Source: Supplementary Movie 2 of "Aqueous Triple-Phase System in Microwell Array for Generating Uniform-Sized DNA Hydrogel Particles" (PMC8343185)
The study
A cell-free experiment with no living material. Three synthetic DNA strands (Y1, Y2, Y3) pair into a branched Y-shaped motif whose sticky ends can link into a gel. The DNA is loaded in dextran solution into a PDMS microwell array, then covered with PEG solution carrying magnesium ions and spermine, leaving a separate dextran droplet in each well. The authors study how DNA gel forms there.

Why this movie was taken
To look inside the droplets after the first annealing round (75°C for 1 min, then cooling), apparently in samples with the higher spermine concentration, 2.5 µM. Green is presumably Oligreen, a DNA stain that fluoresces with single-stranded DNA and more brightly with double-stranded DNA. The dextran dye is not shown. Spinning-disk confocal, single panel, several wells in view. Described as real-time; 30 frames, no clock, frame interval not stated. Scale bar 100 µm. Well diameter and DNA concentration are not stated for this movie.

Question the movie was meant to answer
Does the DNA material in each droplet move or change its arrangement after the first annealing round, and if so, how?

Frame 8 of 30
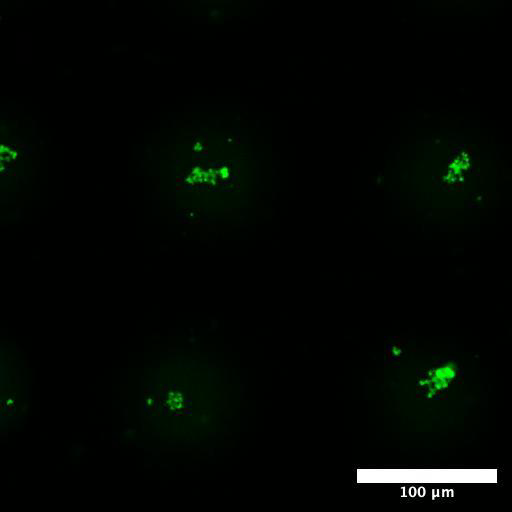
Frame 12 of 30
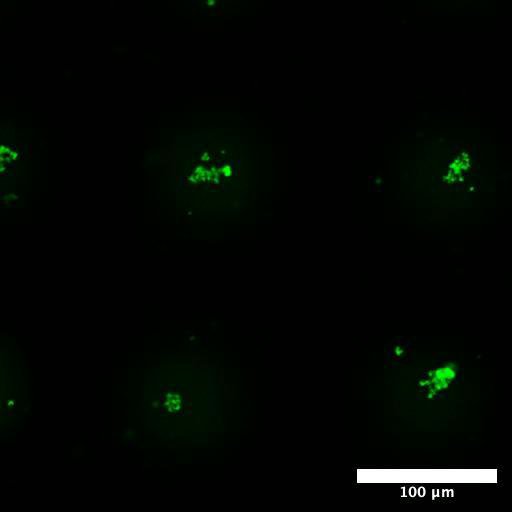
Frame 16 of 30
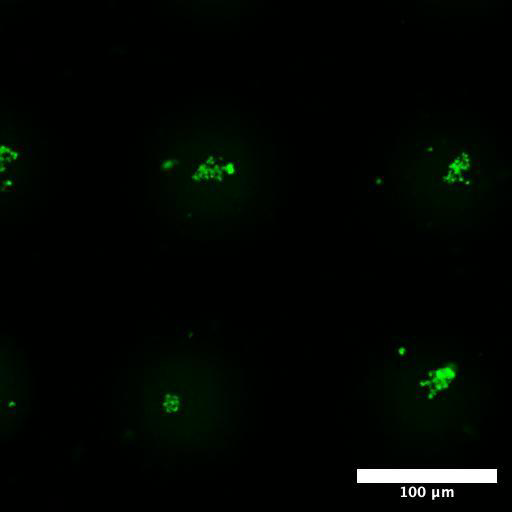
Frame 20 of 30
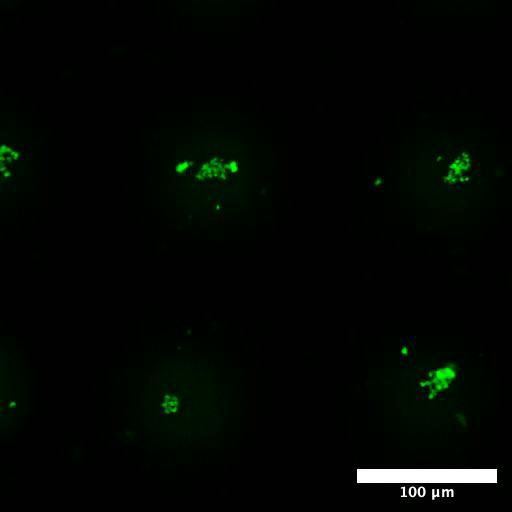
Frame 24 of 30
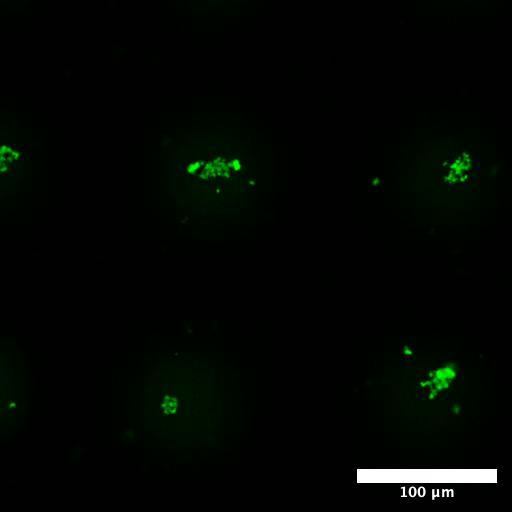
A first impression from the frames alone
Pieces slow steadily as they near the cluster, as if inward speed scales with distance. By-eye tracking shows the first clump's step falling from about 4 µm per frame (frames 5-6) to about 1 µm or less (frames 13-16). The grain from below falls from about 4 to about 1 µm per frame between frames 18 and 30, and the grains from the upper right and right also slow. Earlier notes called some of these steps 'nearly even'. Gradual slowing from four directions, starting many grain diameters before contact, is what a converging stagnation-point flow would give (speed proportional to radius). Settling down a bowl-shaped interface, or shrinkage of the droplet or of an unseen dilute DNA network, could give the same law. A short-range attraction would instead speed pieces up near contact, and lubrication drag should act only near contact. The law narrows the mechanism and gives a rate constant per frame.

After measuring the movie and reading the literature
DNA clumps slow down while converging in droplets
In this movie 10 of 14 tracked loose DNA pieces slow steadily as they converge inside their droplets, as expected for particles carried to the meeting point of the circulating flow that the authors already report, although not every piece and not every well does this.

The slowing is real, but the proposed law is only approximate. Two tests that the mechanism needs, inert beads and depth imaging, cannot be run on these files, and the shared-slope test proposed by the first reader came out against a strict law.

In the upper middle well all four pieces named by the reader slow as they approach the central cluster. The top clump falls from 4.35 to 0.71 µm per frame, the upper-right grain from 3.8 to 0.6, the one from below from about 4 to 1.2, and the one from the right from about 2.8 to 1.0. Counting every track that passed one cut in the movie, 10 of 14 loose pieces slow and 4 show no trend. The clearest exception is a clump in the lower right well that creeps inward at about 0.6 µm per frame for all 30 frames.

Relative to the drifting cluster, speed in the upper middle well is roughly 0.10 of the remaining distance per frame, with an exponent of 0.92 (0.83-1.10). Yet slopes differ between the six pieces, 0.076 to 0.127, and distance to the cluster's edge predicts speed better than distance to the centre. A weak grain left out of the fit nearly stops far away. So the flow converges, but a clean stagnation-point law with one rate is not shown.

Droplet shrinkage is some sixty times too slow. Attraction would speed pieces up near contact, and none of the six does over its track. Lubrication cannot alone explain slowing that begins 15-24 µm away. Settling on a curved interface is weakened, not excluded, because the largest clump has the lowest slope; that is one clump.

Circulation is supported by a grain that fades out of focus beside the lower middle cluster, and by a clump in Video 1 that moves outward and speeds up. Video 1 is mixed overall: 5 of 13 tracks slow, 3 speed up, 5 show no trend, and two of the three that speed up move inward from the rim of one well. A different depth in the circulation could explain this, but depth was not recorded.

The authors already report convective flow joining aggregates at the top centre, and suggest thermocapillary convection. They measure no speeds. Vortices that gather particles are known elsewhere, and the linear law is textbook. What is left is a rough rate for a reported flow, in one well, with its exceptions; the driver stays untested.

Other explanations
1. Droplet shrinkage. For: stain-glow radius falls 39.6 to 37.8 µm. Against: about 0.0016 per frame, some 60 times below k; the glow is a thresholded proxy and may include bleaching. Likelihood 0.01.
2. Contraction of an unseen dilute DNA network. For: would give a linear law. Against: outward accelerating motion (1 clump, Video 1), 4 of 14 pieces not following, fading out of plane. Likelihood 0.04.
3. Sliding or settling on a curved interface. For: speed proportional to r near its lowest or highest point; the paper places aggregates at the interface. Against: it should favour large pieces, yet the largest of six has the lowest slope, 0.076; this is one clump, confounded by approach direction, so weak. Outward motion in Video 1 also speaks against. Likelihood 0.1.
4. Attraction by the cluster. It should speed pieces up near contact: 0 of 6 pieces in the upper middle well do, apart from a single final jump of the grain from below in frame 30. Unlikely as main driver at resolved distances.
5. Lubrication or obstruction by the cluster. For: gap is the best single predictor. Against as sole cause: slowing starts many grain diameters away, and extrapolated speed at zero gap is 0.74 µm/frame. Possible contributor.
6. Projection of a path turning out of the plane: part of the flow explanation; not separable from one plane.
7. Artefact: no repeated frames; cluster drift subtracted; pieces at different times and directions slow; unlikely.

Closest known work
Nearest: PMC8343185 (source, opened in full). Same flow, same gathering and a proposed cause. Left as new: only the measured slowing, about 0.1 per frame in one well, and its exceptions.
PMC9786868 (opened at passages): toroidal vortex carries beads inward in the lower layer and outward in the upper, stopping in a central cluster. Same geometry; differs in laser/electrothermal driving in a channel. No speed-radius law seen in the passages read.
PMC6858441 (opened at passages): thermocapillary toroidal convection drags particles to a chosen point. Same passive drag; different material.
PMC8618690 (opened at passages): Marangoni flow gathers particles at the centre of evaporating drops. Same gathering; different drop.
PMC12825336 (opened at passages): PDMS takes up water from PEG/dextran; a possible other driver, not tested here.
Speed proportional to distance near a stagnation point is textbook fluid mechanics (established knowledge).

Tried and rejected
Strict single slope per well: rejected. Lab-frame sink: worse than cluster frame, rms 0.69 versus 0.54 px. Shrinkage: too slow. Constant speed, r² and sqrt r: poorer overall, though constant speed wins for 2 of 6 held-out pieces. The weak lower-left grain was left out of the sink fit, which flatters the law. My first Video 1 set was hand-picked and overstated the repeat; a check replaces it with all tracks passing one cut. Other-well slopes include weak or null ones: 0.024±0.038, 0.020±0.035, 0.004±0.010, -0.002±0.037. Bead control, z-stack and conversion to per second: not possible here.

